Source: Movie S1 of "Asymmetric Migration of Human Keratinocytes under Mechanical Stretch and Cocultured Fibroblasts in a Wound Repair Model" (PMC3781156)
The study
The authors culture human HaCaT keratinocytes and human dermal fibroblasts, alone or together, on an elastic PDMS membrane that can be held at 20% static stretch, and measure sideways cell migration as a model of wound repair. They also test migration through porous membranes and the role of growth factors.

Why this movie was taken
It illustrates the lateral migration assay, viewed at the left side of a HaCaT sheet; Movie S2 covers the right side. Cells were seeded in a central zone about 8 mm wide on collagen I-coated PDMS. The text cites the movie for cells cultured alone; whether the membrane was stretched is not stated. Greyscale images of live cells from an inverted microscope, with no fluorescent marker described. Images were taken about every 24 h; printed labels run from Day 0 to Day 6. No scale bar is visible in the first and last frames. The picture area is larger at Day 6 than at Day 0, and dark bands divide it; the paper does not explain these bands in the movie.

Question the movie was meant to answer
Does the position of the left edge of the cell sheet change over six days, and if so, how?

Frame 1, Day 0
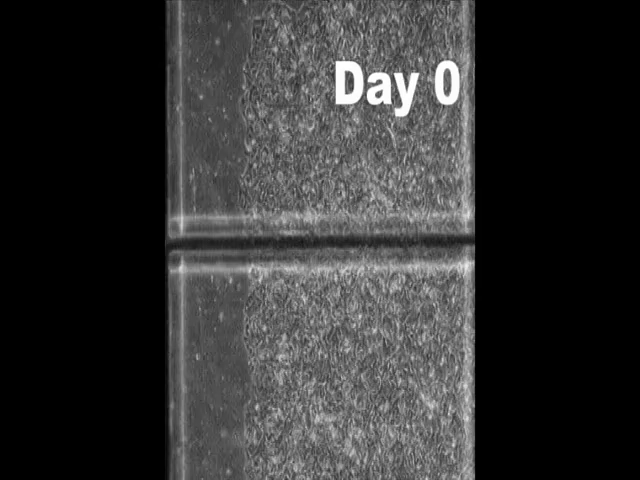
HaCaT keratinocytes, an immortalised human epidermal line, form a dense sheet here beside open collagen I-coated PDMS, an arrangement that mimics a wound margin without cutting the cells. In other keratinocyte cultures, integrins such as α2β1 grip collagen, and Rac- and Arp2/3-driven actin polymerisation pushes lamellipodia into free space. E-cadherin junctions and desmosomes keep followers attached to leaders, so the sheet moves as a collective. Over days, division also supplies cells, and growth factors such as EGF-family ligands promote both migration and proliferation. The assay asks how far this margin travels in six days; edge position alone cannot separate crawling from expansion driven by division.

At Day 0 the sheet is packed right up to its border, and that border is nearly straight with only small irregularities, as expected if the seeding zone set its shape and outgrowth has barely begun. No leader-cell fingers are evident, and lamellipodia are too fine to judge at this magnification. The collagen outside the margin is almost empty; its sparse bright specks are probably stray cells or debris. The sheet's texture continues on both sides of the dark band and into its pale borders, so the band is not a wound; it is more likely a line belonging to the membrane or its support.

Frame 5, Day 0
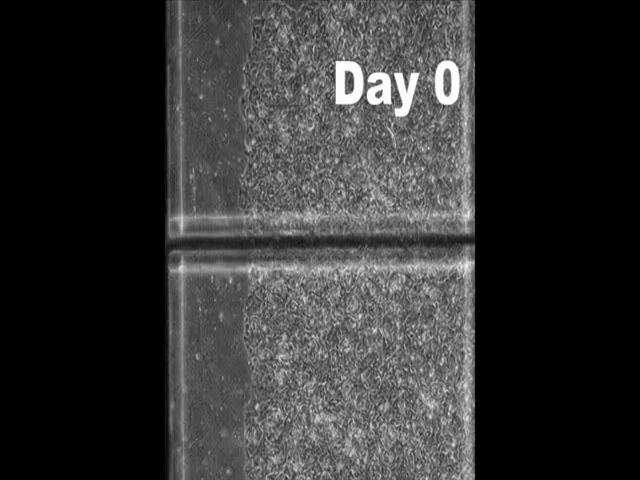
The HaCaT sheet has not visibly changed: its margin keeps the same small irregularities, and the specks on the open collagen sit in the same places. The label is still Day 0 and images were taken about once a day, so this is almost certainly the same image held on screen. The stillness therefore says nothing about whether the keratinocytes are paused, still spreading after seeding or already crawling. The cell texture looks crisper, but the margin and individual landmarks stay put, so this is better read as video compression settling than as cells rounding up, flattening or rearranging their junctions.

This margin is the baseline for judging later advance. The stationary specks cannot yet be sorted into attached cells and debris; that would take a later day showing whether they spread, divide or join the sheet.

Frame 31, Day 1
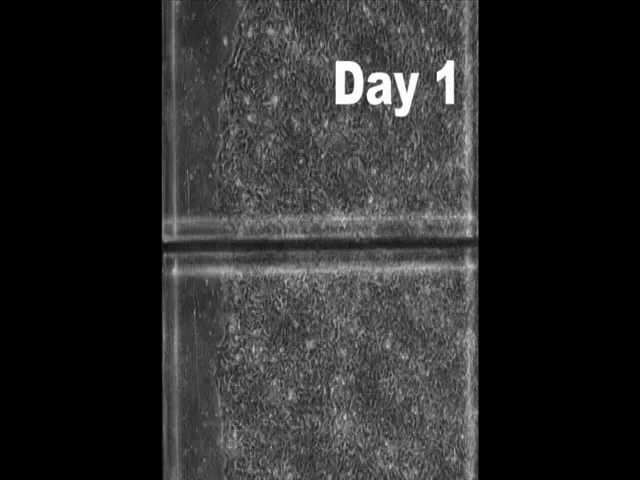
The HaCaT sheet has begun to expand onto the open collagen: its margin has advanced along the whole visible border and the bare strip has narrowed by roughly a quarter to a third, more than the slight change in picture framing can explain. The advance is uneven, with the uppermost stretch lagging, and the border is more ragged than at Day 0. The sheet stays continuous behind it, so followers are probably moving with the edge cells through intact junctions rather than scattering. Crawling and spreading of edge cells probably dominate this first day, but division could contribute, and daily images cannot separate them.

Inside the sheet, the swirled texture has become finer, with many streaks running parallel to the margin. That could mean the keratinocytes have flattened, rearranged or aligned, possibly in response to membrane tension. However, the bare collagen also shows streaks in that direction, so membrane texture or image blur may contribute, and cell alignment is unproven.

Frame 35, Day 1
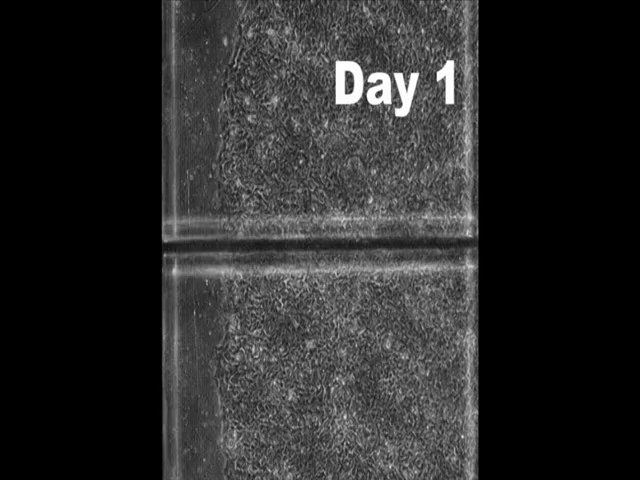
The HaCaT sheet has not visibly moved or rearranged: its ragged margin, the lagging uppermost stretch and the bright spots within the sheet all hold their places. With imaging about once a day, this is almost certainly the same Day 1 image held on screen, so the stillness says nothing about whether the keratinocytes have paused or are still crawling. The advance since Day 0 still stands.

One earlier reading needs correcting: the streaks parallel to the margin were mostly video compression, because they give way to short, winding texture in many directions as the held image sharpens, so they are not evidence that the cells aligned or responded to membrane tension. The sharper view fits a crowded sheet with no obvious common orientation, continuous up to its edge. That supports collective expansion with cell-cell contacts kept, although the junctions themselves cannot be seen, and crawling and division remain inseparable.

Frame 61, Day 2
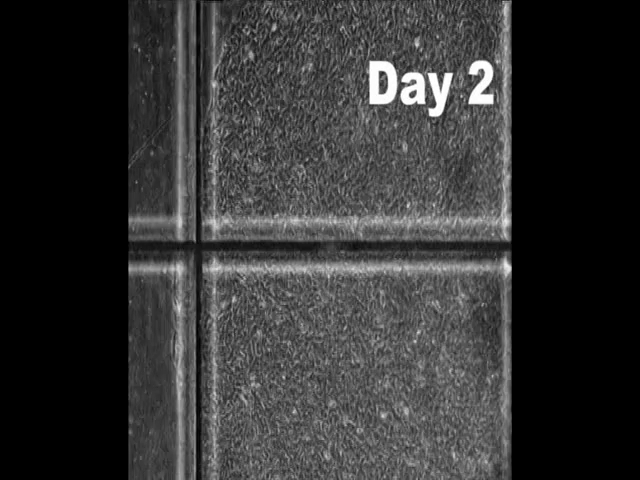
The HaCaT sheet has kept expanding and now occupies nearly all of the strip that was bare at Day 1. Below the crossing its margin has reached the upright dark band, and rippled texture just beyond it suggests cells have passed. The uppermost stretch still lags, leaving a small bare corner, and the margin above the crossing as a whole has mostly stopped just short of the band. Measured from the band, the lower front moved about a quarter of a band spacing, roughly three times its first day's step, whereas the upper front moved about half as far. A clear difference between the two stretches therefore opens during this day.

No gaps open behind the margin, so followers must be keeping pace by crawling, flattening or dividing. A faster second day would fit edge cells that have finished spreading and polarised, with EGF-family signalling and division probably adding to it; none of these is visible, and a dish-wide signal alone would not explain why the upper stretch gained less. The finer upright streaks resemble the Day 1 compression effect, so they are not evidence of alignment. Farther out, the collagen remains largely bare, with no obvious scattered cells, which supports collective expansion.

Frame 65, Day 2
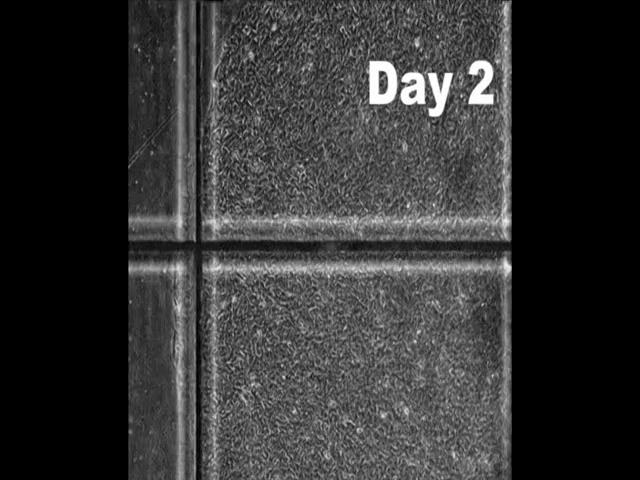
The HaCaT sheet has not visibly moved: the margin at the upright band, the small bare corner at the lagging uppermost stretch and the bright spots within the sheet all hold their places. This is almost certainly the same Day 2 image held on screen, so it says nothing about whether the keratinocytes are still crawling.

As the image sharpens, the upright streaks give way to winding texture with no common direction, so they were not evidence of aligned cells. The rippled patch just beyond the band persists, so it is not a passing compression effect; it still probably marks the front, though an optical effect at the band's edge remains possible.

The keratinocytes near the margin show slightly stronger contrast than those deeper in the sheet, but their texture is no coarser. There is therefore no clear sign yet that edge cells are larger or more spread than the crowded cells behind, as they become in other expanding epithelia; uneven focus or lighting could produce the contrast difference alone.

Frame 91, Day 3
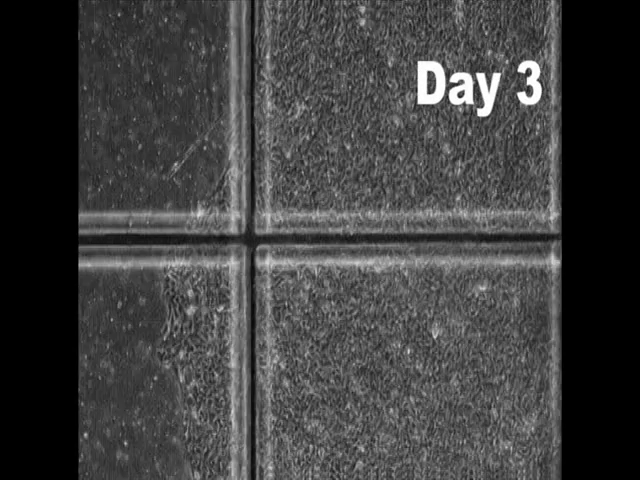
The HaCaT sheet has pushed its front onto fresh collagen: below the crossing a continuous band of cells now lies beyond the upright dark band, confirming that yesterday's rippled patch was the front. This lower front gained about a fifth of a band spacing. The oblique scratch and many specks on the bare collagen keep their places relative to that band, so the advance is real even though the picture now takes in more collagen. It also means the bands are fixed to the membrane or its support, so distances measured from them can be compared from day to day. Because those specks have stayed put, they are probably debris or surface marks rather than crawling cells.

The upper sheet has filled its bare corner but still lags, leaving a slanting margin. Local differences in starting density, adhesion or leader-cell activity could cause this; none can be tested here.

Slightly coarser, crisper texture lies just behind the lower front. This is a first hint that edge keratinocytes spread while those behind stay crowded. No gaps open behind them, so followers probably keep up through crawling and division. The wider bare area shows only sparse specks, so mass dispersal remains unlikely.

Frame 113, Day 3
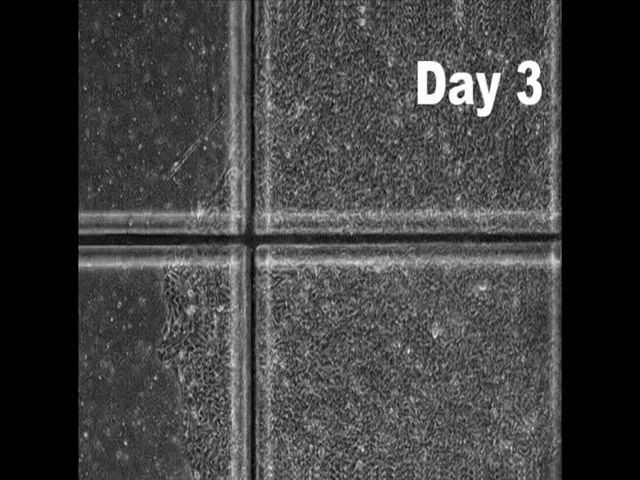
The HaCaT sheet has not visibly moved: the blunt bulge at its front, the slanting upper margin and the bright spots inside the sheet all hold their places. This is almost certainly the same Day 3 image held on screen, so it says nothing about whether the keratinocytes are still advancing.

The coarse texture just behind the front survives as the image sharpens, so it is not a passing compression effect. That fits edge cells that are larger and more spread than the crowded cells behind, although lighting could still contribute. Below the bulge, the margin curves inward along a faint, smooth line. In other epithelia, leader cells pull such bulges forward while an actomyosin cable can smooth the edge between them; here that is only a guess, since neither leader cells nor actin can be identified.

Cell texture also shows in the pale borders of the horizontal band, so the sheet probably continues across it unhindered.

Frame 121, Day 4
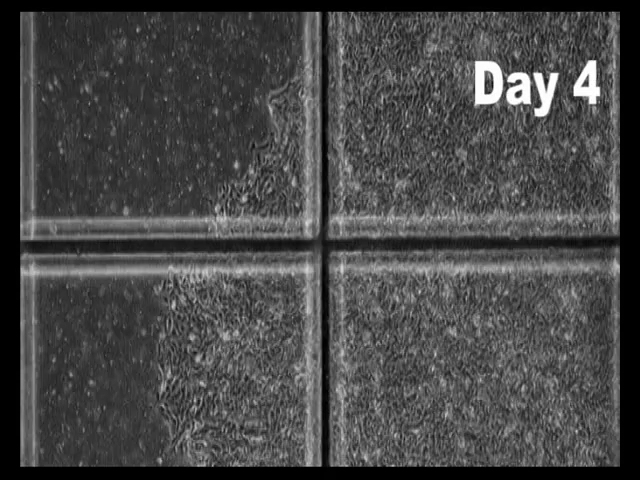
The HaCaT sheet is still expanding: below the crossing its front now lies a little over half a band spacing beyond the upright band, compared with about a quarter at Day 3. Measuring against that spacing allows for the wider framing. The previous bulge is no longer distinct, as neighbouring edge stretches have probably caught up, while new small points project from the margin; leader cells could form these, but none can be identified.

Above the crossing, keratinocytes have spread beyond the band and now cover where the oblique scratch should lie, so it did not stop them. The uppermost stretch still lags, so its delay persists despite continued growth.

The coarse, more open texture now fills a broad zone behind the front, suggesting that spreading reaches many rows back, with crawling followers and probably division keeping the sheet continuous. The upright streaks deeper in the sheet again resemble fresh-frame compression, not alignment.

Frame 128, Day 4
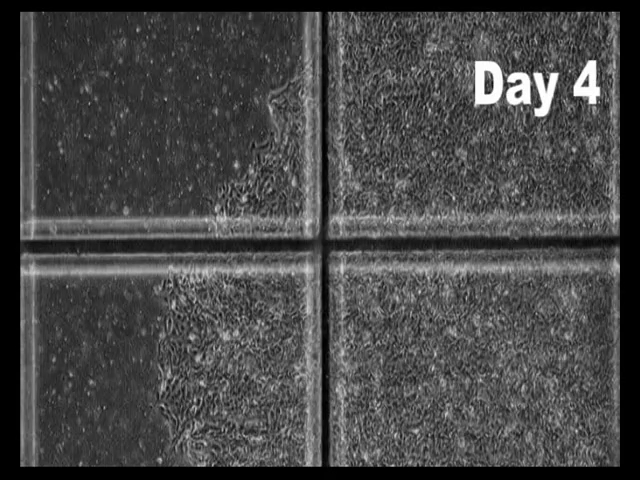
The HaCaT sheet has not visibly moved: the small points on its lower margin, the slanting upper margin and the bright spots among the crowded cells all hold their places. This is almost certainly the same Day 4 image held on screen, so it says nothing about whether the keratinocytes are still advancing. The upright streaks deep in the sheet weaken as the image sharpens, and the grain that remains is no stronger than that on bare collagen, so it gives no evidence that those cells are aligned.

The coarse zone behind the front survives the sharpening, supporting spread-out cells near free space and tighter packing behind, although uneven lighting remains possible. Along the lagging upper margin, the edge forms shallow inward curves between projecting points. In other epithelia, such arcs form where contractile actomyosin spans between sites of strong adhesion; that is only a guess here, since neither actin nor adhesions can be seen and the curves could simply reflect uneven crawling.

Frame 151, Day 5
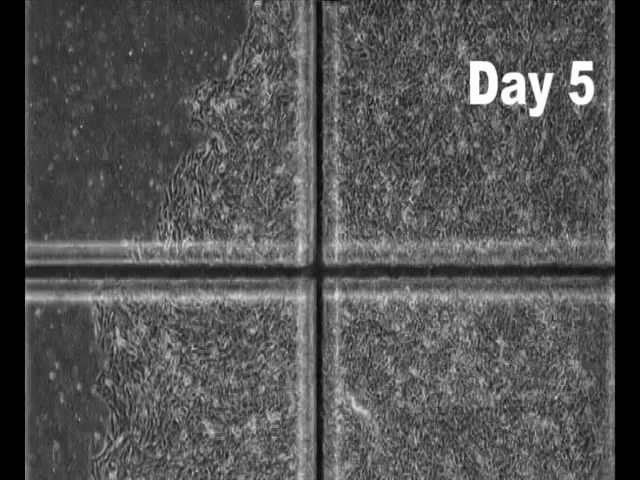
The HaCaT sheet is still expanding, and the lagging upper stretch is now catching up. Measured against band spacing, the lower front has moved from a little over half to nearly three-quarters of a spacing beyond the upright band, apparently a smaller step than the day before. The upper stretch gained about as much near the crossing and clearly more higher up, where a blunt lobe projects. Its earlier delay was therefore not a lasting inability to move; a late start or a local shortage of cells is more likely.

Leader cells could head that lobe, and shallow inward curves again separate projections on the lower margin, but neither leaders nor actin cables can be identified. Followers keep the sheet continuous, with coarse texture still concentrated behind the front, so crawling, spreading and probably division continue together. The upright streaks along the edge may be fresh-frame compression again. A new bright ridge deep in the lower sheet could be piled-up cells or debris.

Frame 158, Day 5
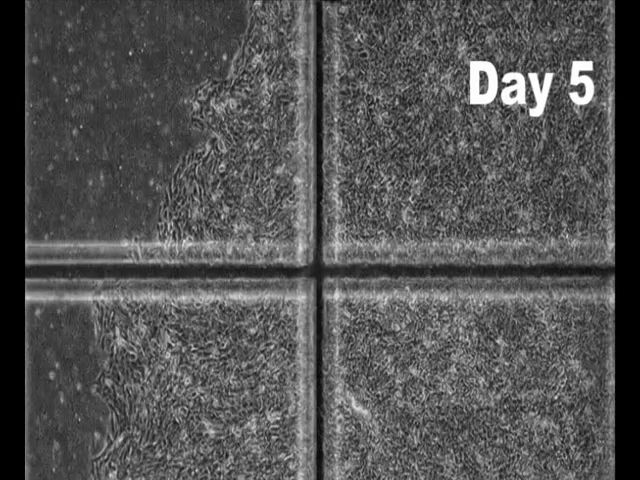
The HaCaT sheet has not visibly moved: the blunt lobe, the inward curves of the lower margin and the bright ridge deep in the sheet all hold their places. This is almost certainly the same Day 5 image held on screen, so it says nothing about whether the keratinocytes are still advancing.

One earlier doubt needs revising: the streaks along the edge survive as the image sharpens, whereas those deep in the sheet dissolve into winding texture, so the edge streaks are probably elongated cells rather than compression. Many run roughly along the margin, clearest just above the crossing. In other epithelia, edge cells can stretch this way under actomyosin tension along the border, which is only a guess here. Membrane stretch acting evenly should have aligned the interior too, so a local edge effect fits better, though crowding could keep interior cells from elongating.

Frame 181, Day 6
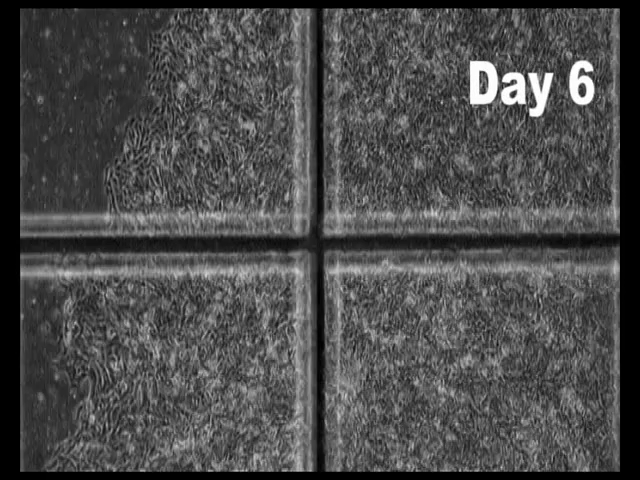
The HaCaT sheet is still expanding, but unevenly: the lower front has gained only about a tenth of a band spacing, less than the day before, while the upper stretch has gained roughly one and a half to two times that. The slanting margin is therefore straightening further. Medium or growth-factor exhaustion across the dish would be expected to slow both stretches, so a local cause, such as differences in cell supply or edge traction, is more likely.

The blunt upper lobe now barely stands out because neighbouring cells have moved up beside it, as the earlier lower bulge did; projections here seem temporary. Elongated cells still run along the margin just above the crossing, though upright streaks deeper inside may again be compression. The bright ridge is no longer evident, so it was probably loose debris or a transient pile-up.

Over six days the edge moved outward at every daily image as a continuous sheet, without obvious scattering; crawling, spreading and division remain inseparable.

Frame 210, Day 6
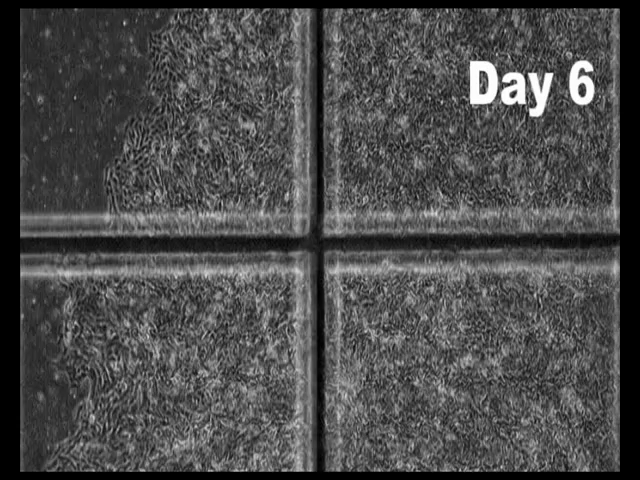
The HaCaT sheet has not visibly moved: the stepped upper margin, the notched lower margin and the specks on open collagen all hold their places. This is almost certainly the same Day 6 image held on screen, so it cannot show whether the keratinocytes have stopped or would continue to advance.

As the image sharpens, the upright streaks in the crowded interior weaken to no more than the faint grain on bare collagen, so those cells again give no evidence of alignment. Elongated texture persists in the newly occupied zone, not only in the outermost cells, and its direction varies: it is nearly upright just above the crossing and well behind that margin, curves behind the lower notch and slants with the margin at the lowest stretch. This supports an effect tied to the expanding front over a single stretch axis, probably through traction or border tension, though neither can be measured here, and the upright background grain makes the upright part the less certain.

The movie therefore ends with the left edge well outside its Day 0 position and still uneven, while the sheet behind it remains continuous.

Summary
HaCaT keratinocytes expand onto bare collagen I as a cohesive sheet, modelling re-epithelialisation without a cut. In other keratinocytes, integrins grip collagen, Rac- and Arp2/3-driven lamellipodia pull edge cells forward, and E-cadherin junctions and desmosomes keep followers attached; division adds cells. None of these molecules is visible here.

At Day 0 the crowded sheet ended in a nearly straight margin. By Day 1 it had advanced modestly and become ragged. During the second day the lower front moved much farther than the upper and reached the upright band; by Day 3 cells clearly lay beyond it below the crossing, while the upper stretch lagged. The lower front took its largest steps, each about a quarter of a band spacing, between Days 1 and 2 and between Days 3 and 4, then slowed to about a tenth by the last day. The upper stretch was catching up by Day 5, and its lobe was largely absorbed by Day 6. Coarser, probably spread cells occupied a zone behind the front, hinted at on Day 3 and clear from Day 4. The sheet stayed continuous throughout, without obvious scattering.

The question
Yes: the left edge moves outward at every daily image, becoming more irregular. Day 0 to Day 1 shows the start, Day 3 the passage beyond the upright band, and Days 5 and 6 continued advance. Specks and a scratch on the collagen keep their places relative to the bands, so the bands serve as a fixed grid. Against it the lower front travelled about 1.1 band spacings in six days and the upper stretch about 0.85. In the companion movie the right edge also moves outward, by about 0.7 of a spacing, which fits a sheet expanding both ways rather than sliding leftward.

The movie answers direction and persistence clearly, but absolute distance and speed only partly, because there is no scale bar and images are daily. It does not separate crawling from division, nor show whether stretch mattered, since stretch status is unstated and there is no control.

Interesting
1. The upper margin fell behind mainly during the second day, but gained more than the lower margin by Day 6. Local cell supply, adhesion or leader activity may set the timing. The difference is clear; its cause is unknown. Mapping starting density and collagen, then tracking nuclei hourly, would test this.

2. Coarse texture behind the front from Day 4 suggests a density gradient, with large, spread cells outside and crowded cells inside. Edge cells of other HaCaT sheets do have larger areas than bulk cells (PMC6764804). I am moderately confident, as lighting could contribute. Membrane and nuclear labels would measure cell area; EdU with and without mitomycin C would show where division occurs and whether advance needs it.

3. Cells near the front appear elongated on Days 5 and 6, often along the local margin, and by Day 6 this reaches well back into the newly covered zone; the interior shows no alignment beyond the grain also seen on bare collagen. Advancing MDCK cells instead elongate in the direction of migration (PMC7591531), so margin-parallel cells could reflect border tension. I am fairly confident of the Day 5 pattern, less of its extent at Day 6, and not of its cause. Actin and phospho-myosin staining, laser ablation of the edge, and matched stretched and unstretched membranes would test it.

